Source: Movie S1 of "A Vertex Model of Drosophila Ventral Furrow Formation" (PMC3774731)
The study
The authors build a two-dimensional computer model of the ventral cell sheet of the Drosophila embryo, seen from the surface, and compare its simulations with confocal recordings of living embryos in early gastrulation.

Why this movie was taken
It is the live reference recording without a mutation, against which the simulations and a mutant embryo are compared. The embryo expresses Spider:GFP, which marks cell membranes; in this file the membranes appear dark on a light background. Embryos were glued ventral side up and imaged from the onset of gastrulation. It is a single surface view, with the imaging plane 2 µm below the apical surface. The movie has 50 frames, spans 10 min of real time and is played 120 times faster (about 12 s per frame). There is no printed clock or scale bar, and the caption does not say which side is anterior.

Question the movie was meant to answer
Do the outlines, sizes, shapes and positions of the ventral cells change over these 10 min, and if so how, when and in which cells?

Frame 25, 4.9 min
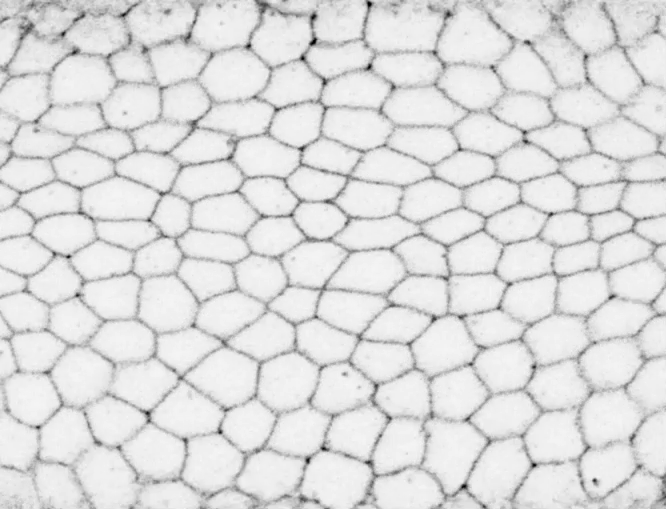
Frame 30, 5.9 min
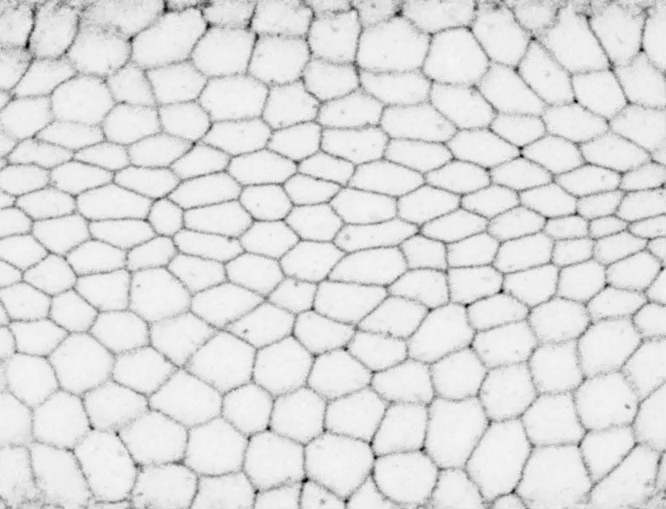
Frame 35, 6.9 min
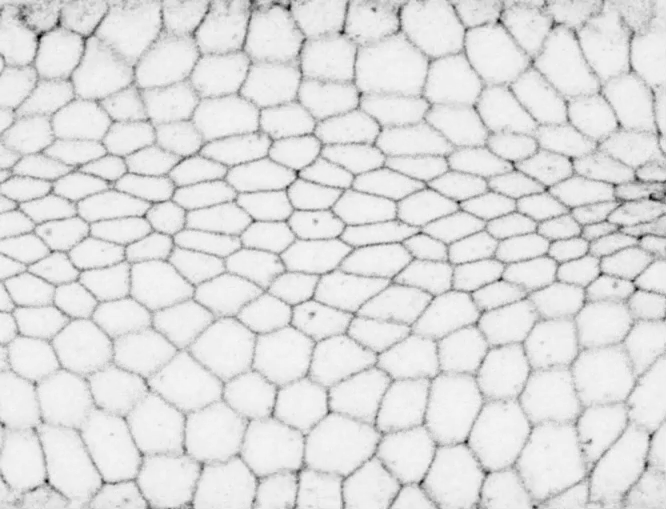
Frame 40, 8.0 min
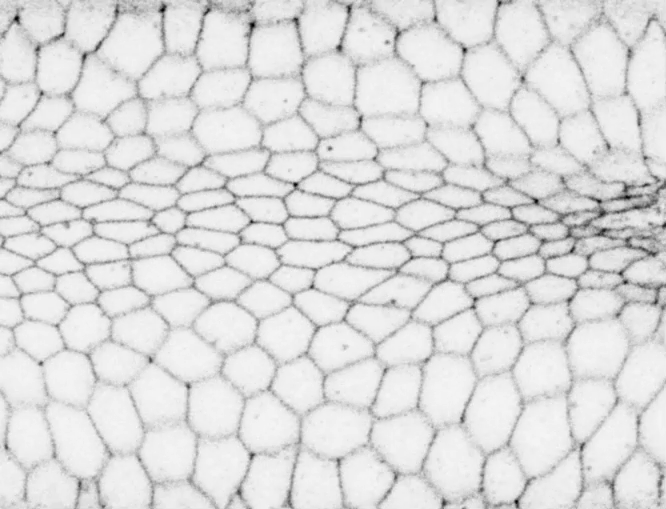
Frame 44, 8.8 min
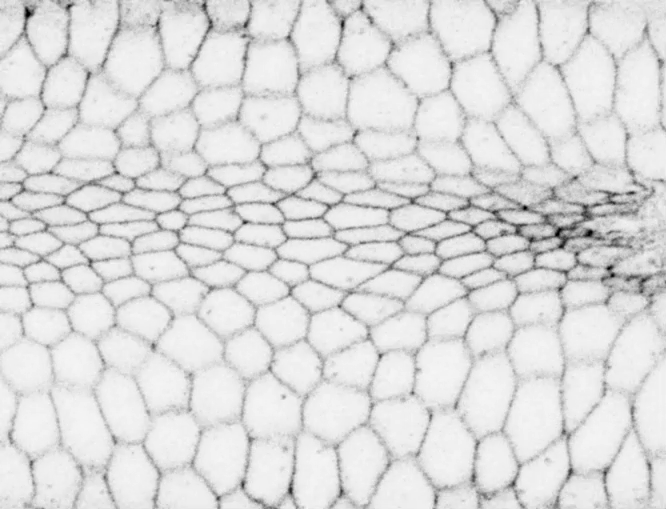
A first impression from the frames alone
Tissue near the tight end reverses its long-axis movement at about 5 min and then moves away from the forming gap. Seen: a traceable cell corner in this region shifts toward the tight end until about 4.3-5.1 min, then drifts back toward the middle of the visible band. From 8.6 to 10.0 min nearby flank borders also move away from the gap, while a compact cell farther along the band barely shifts, which argues against whole-field drift. Inference: the sheet switches from slight lengthening to shortening as strong constriction begins. A contractile end that simply reeled tissue in would pull cells toward itself, so the visible band may pull harder along its length than tissue beyond the edge, or that tissue may yield or push.

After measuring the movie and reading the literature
Fly belly tissue lengthens, then shortens, while furrowing
In one filmed fly embryo, the belly tissue first stretches by about 7-8% along the forming furrow and then, from about six minutes, shortens again, so that cells near the tight end drift back; the likely but untested reason is that one end tightens before its neighbour.

What cannot be tested comes first. There is one wild-type recording, no cut, no force measurement and no view beyond the right edge. The movement below is measured; its cause is inferred.

As the ventral furrow forms, cells near the right, tight end first move toward that end and later come back. I asked whether this is drift, a local pull, or a change in how the sheet deforms.

The reversal is real once drift is removed. Cells were tracked and translation separated from long-axis strain. The sheet lengthens by 7.6 +/-0.5% in frames 1-25 (91 cells) and shortens by 7.8 +/-0.3% in frames 38-50 (111 cells). In the last window the left edge moves right and the right edge moves left, which drift cannot do. Of 166 distant cell pairs, 98% are shorter at frame 50 than at 25. Drift does distort the timing: a shared leftward step at frames 20-22 makes many raw tracks turn near 4 min, whereas net strain turns at about 5-6 min and shortening is strong after 7.5 min.

The strain is uneven. By frame 25 right-end band cells are down to 0.57 of their area (n=6) against 0.78 in the middle (n=9); the right end has shortened by 4% while the middle has stretched by 12%. The early movement toward the tight end therefore looks like ordinary reeling-in. Later every region shortens, and the flanks by nearly as much. Movement away from the gap is the sum of this shortening; its absolute direction, and whether tissue beyond the edge yields or pushes, remain unknown.

Some measurements go against a simple constriction lag. The left end shortens in frames 25-38 although its cells are hardly more constricted than the middle ones. Middle cells narrow to 0.91-0.93 in that window while their positions spread slightly. Over the whole movie band cells narrow to 0.83, more than the distances between them shrink. I therefore put staggered constriction at about 55%.

The sequence is absent in 3 of 3 other movies opened: the twi mutant and two models. These are contrasts rather than clean controls.

The source paper shows stills of what appears to be this recording and plots area and eccentricity. I found no long-axis strain history in what I read; Figs 1, 4 and later were not opened. The nearest paper, PMC9187723, already reports antero-posterior contraction and a furrow deepening first in mid-embryo, but with uniform constriction along the axis. What is left as new is a lengthen-then-shorten sequence in one embryo, which needs longer fields and more embryos.

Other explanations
1. Whole-embryo drift alone, <3%: strain is translation-free and the two sides move oppositely. Drift does explain the sharp raw turning point near frame 20, and absolute motion away from the gap remains unproven, because no fixed landmark was used.
2. Tilt or curvature near the deepening furrow as the main cause, about 10%: right-end tissue drops below the plane at 8-10 min. Against: flanks in focus shorten as much, and the left side also moves inward. Tilt may still bias cell widths. No z-stack exists to test it.
3. A changing load outside the view (poles or other half of the furrow yielding or pushing; the first reader's idea), about 20%: it would fit flank participation and the left end's shortening, but is invisible. Early motion toward a shortening tight end is what reeling-in predicts, so the contrast with reeling-in concerns the late phase only.
4. Early lengthening as a passive response to narrowing across the furrow, about 10% as the main cause and probably a contributor: the middle narrows to 0.71 and widens to 1.10, but the right end narrows more (0.60) without lengthening.
5. Segmentation or tracking error, <3% for the sign of the two phases: positions, pair distances and cell widths agree in direction. It could contribute to the mismatch in size, especially at the right end in frames 38-50, where only 4 cells remain (area 0.70 +/-0.14).

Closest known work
Nearest: PMC9187723 (opened). Same: the furrow forms first and deepest in mid-embryo and is delayed nearer the poles; cells contract along the antero-posterior axis in vivo; little tissue deformation occurs along it; the polar caps are drawn inward. Differs: it reports apical constriction as uniform along the axis, whereas here the tight end is ahead. The passages read describe no early lengthening and no reversal. What is left as new is that two-phase sequence and the regional difference, in one embryo. Its supplementary figures on antero-posterior cell size were not viewed.

PMC5440693 (opened, keyword passages): tension and fibres along the furrow; no such strain history found there.

PMC4846315 (opened, keyword passages): embryo-scale movements, dorsal cells shortening along the antero-posterior axis; no ventral reversal found there.

PMC11081494 (opened, keyword passages): mesoderm pulls ectoderm across the axis and ventral cells contract mainly in that direction.

PMC8284804 (abstract only): chains of constricting cells under tensile feedback.

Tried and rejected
Whole-field phase correlation failed for a library reason and was replaced by a per-frame fit to tracks. Rejected: pure drift (opposite motion at the two sides); a band-only effect (flanks shorten equally in frames 38-50); a single uniform strain (the middle stretches while the right end shortens). Withdrawn on checking: the statement that cell-width change accounts for tissue strain in size; it matches in direction only. The twi and model movies are contrasts, not clean controls, since timing and boundaries differ. Anterior cannot be assigned; placing mid-embryo at the right is an inference from published furrow propagation.

